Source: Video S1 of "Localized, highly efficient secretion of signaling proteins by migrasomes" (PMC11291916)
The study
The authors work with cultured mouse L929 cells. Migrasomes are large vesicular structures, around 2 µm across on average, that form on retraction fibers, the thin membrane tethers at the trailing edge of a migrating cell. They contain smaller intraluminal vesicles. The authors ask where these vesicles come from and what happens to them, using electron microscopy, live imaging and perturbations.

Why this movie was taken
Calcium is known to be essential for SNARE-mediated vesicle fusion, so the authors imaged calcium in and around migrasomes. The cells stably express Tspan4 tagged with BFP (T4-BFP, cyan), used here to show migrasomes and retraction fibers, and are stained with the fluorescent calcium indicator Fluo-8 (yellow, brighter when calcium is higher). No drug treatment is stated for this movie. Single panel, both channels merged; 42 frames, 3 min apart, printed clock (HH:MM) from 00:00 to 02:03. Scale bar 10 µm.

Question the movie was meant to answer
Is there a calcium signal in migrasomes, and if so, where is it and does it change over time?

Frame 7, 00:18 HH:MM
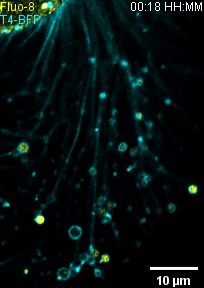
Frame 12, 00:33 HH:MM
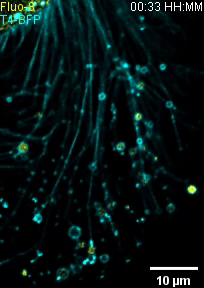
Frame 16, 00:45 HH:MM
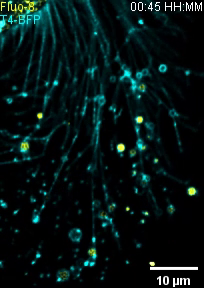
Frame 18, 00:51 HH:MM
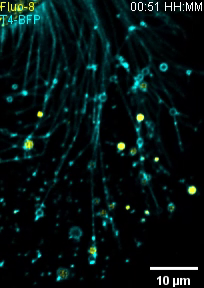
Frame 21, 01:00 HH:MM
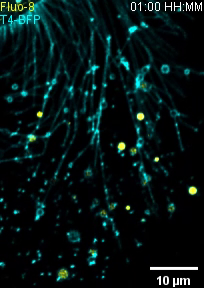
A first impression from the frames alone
Lumenal Fluo-8 takes a grainy and a uniform form, and one migrasome switches between them. Seen: the migrasome between the fibers has patchy weak Fluo-8 through 00:36 and a uniformly filled lumen from 00:42. The one at the left-hand crossing stays grainy for a long time, and the largest gains only grains. Inference: grains could be intraluminal vesicles that hold or exclude dye, and uniform filling could be calcium flooding the surrounding cytosol, or dye or calcium released from those vesicles. This would bear on vesicle fate, but low photon counts, sharpening and saturation can also make weak signal grainy and strong signal smooth.

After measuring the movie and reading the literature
Grainy-to-smooth calcium dye signal mostly follows brightness
One migrasome does go from faint, speckled calcium dye to a bright, even fill within a few minutes, but in all six migrasomes measured the speckle fades as the signal brightens, much of it could be imaging noise and video compression, and the paper already reports the faint-dots-to-filled sequence.

What cannot be tested comes first: raw unsaturated frames, immediate repeat exposures, a calcium-insensitive dye and a vesicle marker are all missing, so the cause of the grain and of the brightening stays open.

What is seen is as the first reader described. The migrasome between the fibres has mean lumenal Fluo-8 of 11-43 through frame 13, 122 at frame 14, 213 at frame 15, then clipped signal until it vanishes at frame 22 with its Tspan4 ring still present. The left-hand one stays patchy at 32-135 through frame 16, and the largest reaches only about 40.

The grainy and smooth looks do not behave as two forms. In six of six tracked migrasomes, relative graininess falls as the signal rises, using unsaturated frames only, and five of six lie on one common curve that explains 80% of the variation. At frame 14, mean 122, the switching migrasome is as smooth as the left one at mean 135 (0.10 each). Uniform simulated lumens turn grainy when dim and compressed, and dimming the movie's own smooth lumens to frames 11-13 gives 0.14-0.25 against 0.26 observed.

Noise does not explain everything, though. In five of five migrasomes with dim frames, real lumens are grainier than the average simulated uniform ones at all three compression settings. In one, at the lower right, grain positions persist between consecutive frames (0.31) at or beyond 95-100% of simulations; the small one does so only if compression was light. The other four are within the simulated range, the switching one marginally so at light compression. The test detects planted grains poorly, so these nulls exclude little. The simulations assume gain, blur and codec values that are not known. I hold low-signal effects as the main source at about 65%, with real vesicles contributing substantially at about 25%.

The brightening itself is not focus or drift: the ring is steady in intensity and position across it. Four of six tracked migrasomes reach near or full display saturation. Calcium entry, dye release and vesicle discharge are not distinguished.

The source paper reports this sequence from this movie: faint dots at the edge, then signal pervading the lumen, with three examples in Fig 1e. No supplement shows Fluo-8, and the two other movies opened contain none. What remains is a caution for one field of one cell: in this deposited file, dots in dim migrasomes should not be read as vesicles without raw data.

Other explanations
1) Grains are intraluminal vesicles that hold dye/calcium, with uniform fill as release into the lumen or calcium entry. About 25% for a substantial contribution to the visible grain. For: excess CV over simulation in 5 of 5; above-null lag-1 persistence in the lower-right migrasome and, at light compression, in the small one; VAMP2 vesicles inside migrasomes by SIM (Fig 2a), EM-packed vesicles (Fig 1c). Against: persistence is within the simulated range in 4 of 6 (switching, left, right, right-fibre; the switching one is marginal at light compression, 5% of simulations), and by lag 3 it is unremarkable in 5 of 6 and marginal in the lower-right one (5-15%). The persistence test is insensitive (planted 100% contrast fixed grains gave lag-1 of 0.05-0.58, 30% contrast looked like none), so its nulls carry little weight; vesicles could also move within 3 min.
2) Vesicles exclude dye (dark holes). About 7%. Holes should survive when the lumen brightens; CV is only 0.10 at unsaturated frame 14.
3) The brightness step is focus or drift: about 3%. T4 ring intensity is 103-118 over frames 11-16 and position moves <1 px.
4) Smoothness is only clipping: true in part for frames 15-21, but the fall in CV is also present using only frames with mean <200 in 6 of 6.

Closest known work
PMC11291916 (opened): the same movie and the same dots-to-filled sequence, with a vesicle-fusion reading. Left as new: only the measurement that graininess follows brightness in 6 of 6 migrasomes and the resulting caution. PMC11473597 (opened, passages): review; calcium acts in migrasome formation via synaptotagmin-1, and migrasomes rupture or leak; no Fluo-8 texture in the passages read. PMC11103717 (opened, passages): imaging protocols incl. calcein-AM; no calcium texture in the passages read. PMC11035859: attempted, not in the open collection. PMC9023195: abstract only, migrasome rupture.

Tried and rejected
Raw grain persistence (left 0.45, small 0.42, switching 0.35) was set aside as evidence for fixed grains after smooth shape removal, except that the lower-right migrasome (0.31) stays above simulation. My earlier statement that SD is nearly constant with mean is withdrawn: it rises clearly in 2 of 6, borderline in one, and not in three. My earlier 80% for noise is lowered because simulated uniform lumens were less grainy than real ones in 5 of 5. Left track in a check is lost after about frame 16-18 and not used; tracks 'low', 'lowleft', 'lf52' had too few unsaturated frames. S2 and S3 carry no calcium signal.

